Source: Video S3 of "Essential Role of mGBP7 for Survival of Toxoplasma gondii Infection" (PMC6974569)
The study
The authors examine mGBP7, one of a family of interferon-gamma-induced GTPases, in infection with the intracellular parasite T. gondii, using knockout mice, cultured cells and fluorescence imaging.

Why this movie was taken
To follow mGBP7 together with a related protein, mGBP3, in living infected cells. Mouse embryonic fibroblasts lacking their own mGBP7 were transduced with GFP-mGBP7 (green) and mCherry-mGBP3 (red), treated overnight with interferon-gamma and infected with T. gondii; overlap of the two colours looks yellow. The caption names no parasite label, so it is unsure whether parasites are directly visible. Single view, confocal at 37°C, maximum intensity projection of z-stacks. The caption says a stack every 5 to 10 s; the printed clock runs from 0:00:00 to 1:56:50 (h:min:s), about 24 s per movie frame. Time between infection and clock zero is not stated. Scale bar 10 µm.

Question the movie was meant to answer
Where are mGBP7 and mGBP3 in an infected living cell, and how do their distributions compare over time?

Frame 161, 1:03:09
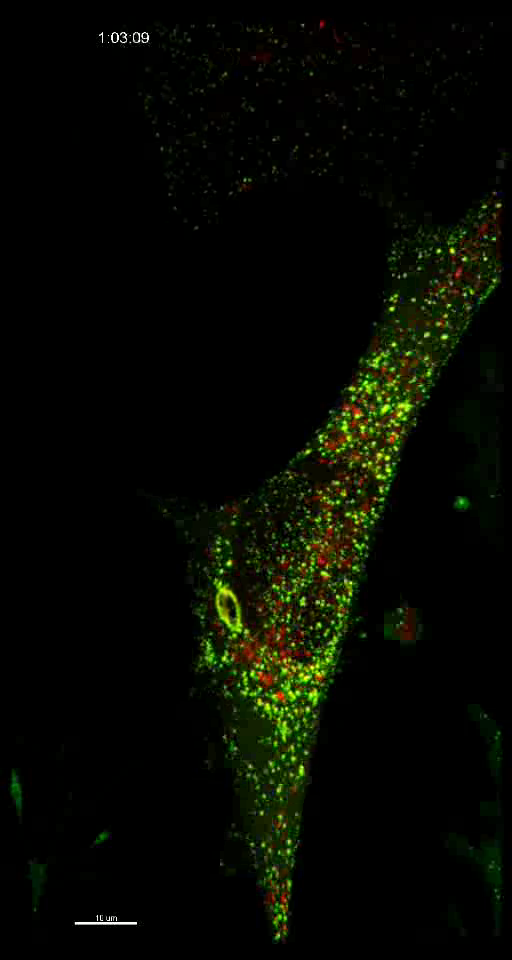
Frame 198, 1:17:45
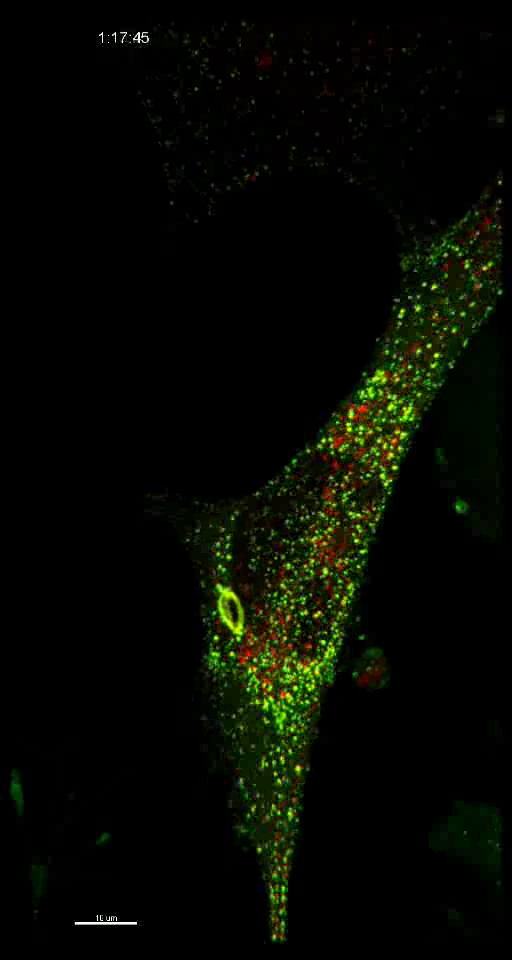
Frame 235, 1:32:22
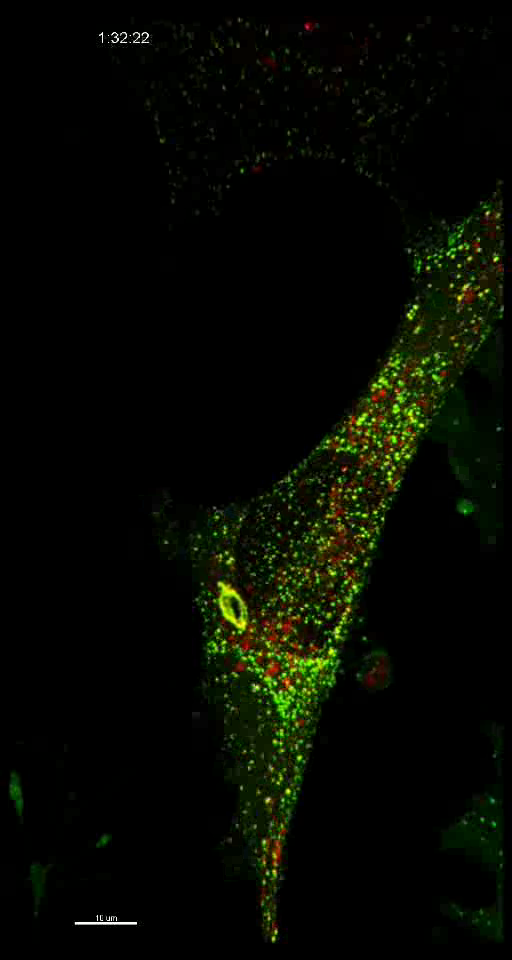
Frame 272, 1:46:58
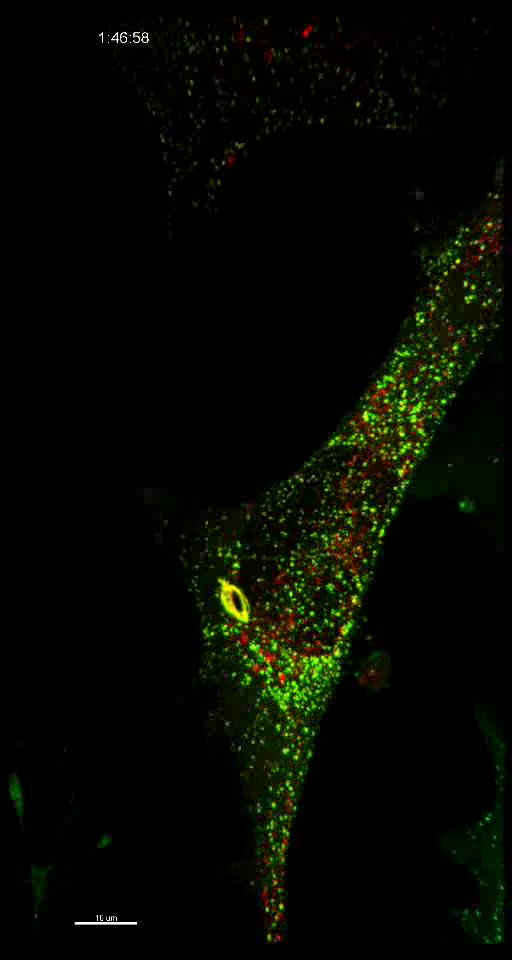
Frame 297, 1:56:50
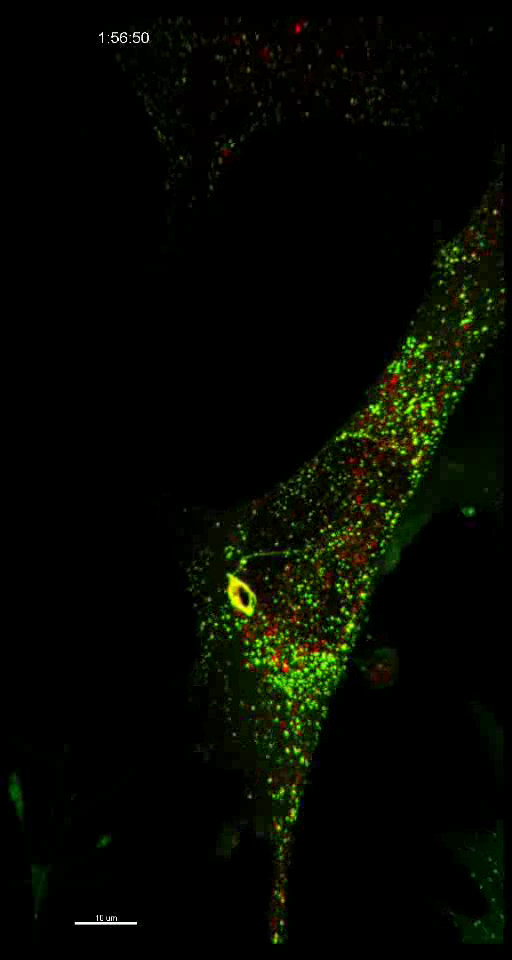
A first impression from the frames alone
The GBP coat separates into two lines, then fills in as a broad band that narrows the dark lumen. Seen: the coat is a single thin rim up to about frame 161. It broadens inward, reads as two lines by about frames 187-203, and becomes one thick band by about frames 246-254. The outer outline stays unbroken and does not swell. Known: GBPs can reach the parasite surface or the space around it after vacuole damage. Inference: a second GBP-bearing membrane may form inside an outwardly intact coat, such as an inward fold, a GBP layer in the space around the parasite, or GBP on the parasite. That would be gradual one-sided entry without visible collapse. A tilted shell in the maximum projection could give the same picture.

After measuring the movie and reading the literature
Coat's two lines were there early, then brightened
In the one vacuole filmed, the second line in the immune protein coat did not split off late but was visible early and then brightened; a tilted coat in a flattened image is the likeliest cause, though a late second line on the opposite wall is not fully explained by it.

Decisive tests are missing: no z-slices, and no parasite or vacuole-membrane marker. Everything below concerns one coated, parasite-sized vacuole.

Guanylate-binding proteins (GBPs) coat the vacuole in which Toxoplasma lives. The first reader saw one wall of such a coat split into two lines and fill in, and proposed a second GBP-bearing membrane inside an intact coat.

The broad late band is real in both colours. The late split is not. After turning each frame to the body's axis, that wall already shows two lines in 40 of 48 frames before frame 161, and their spacing barely changes (0.89 to 0.97 µm). The lumen narrows by 0.1-0.2 µm and then recovers. The main change is brightness: inner relative to outer rises from about 0.64 to 0.91 in red and 0.53 to 0.79 in green.

The opposite wall also doubles, but with its faint line outside. A fold or a layer on the parasite would lie inside on every wall. Two unequal rims of one tilted, incomplete coat, flattened by maximum projection, would give inside on one wall and outside on the other. The body turns 25 degrees in the image and looks 19% shorter, and fixed Movie S4 shows an open-belt coat. Gain with clipping alone brings the early profile near the late one. I favour tilt plus continued loading.

Several measurements speak against me. The opposite wall's doubling appears late (0 of 48, 14 of 60, 76 of 77 frames) with narrower spacing, about 0.5-0.65 µm; a rigid tilted belt predicts equal spacing throughout. The apparent coupling of the two faint lines (r about 0.93) drops to 0.43 after detrending. A symmetric belt model failed. I lowered the explanation to 55%; a late layer outside that wall stays possible.

GBP entry is not detected. In Movie S2, where the authors report mGBP2 crossing the membrane, lumen relative to rim goes from 0.02 to 0.35 in about ten frames and then about 0.5; here it ends at 0.02 green and 0.12 red, never above 0.17. S2's single vacuole has a two-lined flank in its first frame.

The paper uses this movie only for colocalisation. Fig S2B shows a thick one-sided mGBP3 coat in a fixed cell. PMC4786432 already describes GBP entry with and without rupture. What remains is a weak lead: mGBP7 rising before mGBP3 on the inner line, in one vacuole.

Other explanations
A second GBP layer or row of vesicles docking outside the nucleus-side wall late on, about 15%. For: late onset there (76 of 77 late frames, 0 of 48 early). Against: smooth line sharing both poles; says nothing about the cell-edge line.
GBP entering the vacuole space or coating the parasite, about 12%. For: known for GBPs; the inner line gains most; lumen/rim red creeps from 0 to 0.09-0.16 late, green peaks at 0.17. Against: no filling. In S2 (1 vacuole), where the authors report mGBP2 entry, the same measure goes from 0.02 to 0.35 in about 10 frames, then about 0.5. The inner line predates the proposed time and the second line on the other wall is outside. Absence of entry into a narrow space below resolution is not excluded.
Second overlapping coated structure, about 9%. For: unequal spacing on the two walls. Against: shared poles.
Inward fold of the coat, about 6%. For: ruffling of the vacuole membrane is known. Against: early, fixed line.
Display or focus alone, about 3%. Against: coat brightens while mean cell signal falls in both colours.

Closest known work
Nearest: PMC4786432 (opened by passages). Same: live GBP ring in MEFs; mGBP2 stays on the vacuole membrane, penetrates into the vacuole space and reaches the parasite, or the vacuole rounds and ruptures. 61.1% stayed at the membrane, 1.8% reached the parasite without apparent loss of integrity (110 vacuoles). Differs: mGBP2, with xz/yz views and parasite stain. What is left as new here: only an untested order of loading of mGBP7 and mGBP3 in one vacuole.
PMC6974569 (source, opened): mGBP2 entry in S2, mGBP7 inside parasites, broad mGBP3 coat in Fig S2B.
PMC2629126 (opened by passages): IRG-coated vacuoles round up just before sudden rupture. Partial resemblance to the shortening; no rupture here.
PMC10973475 (opened by passages): membrane ruffling by EM and intravacuolar network collapse in macrophages.
PMC11761162 (opened by passages): mGBP2 and galectin-9; no matching live sequence in passages read.

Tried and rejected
Late separation of lines on the cell-edge wall: rejected. Coupled brightening of the two faint lines as proof of one structure: rejected by controls and detrending. Symmetric tilted-belt simulation: did not match. Lumen filling: not detected, S2 as positive control. Duplicate frames and cell-wide brightening: not the cause. Hole area by threshold discarded because the threshold changed as the coat brightened. Segmentation failed before frame 113, so earlier coat judged by eye.

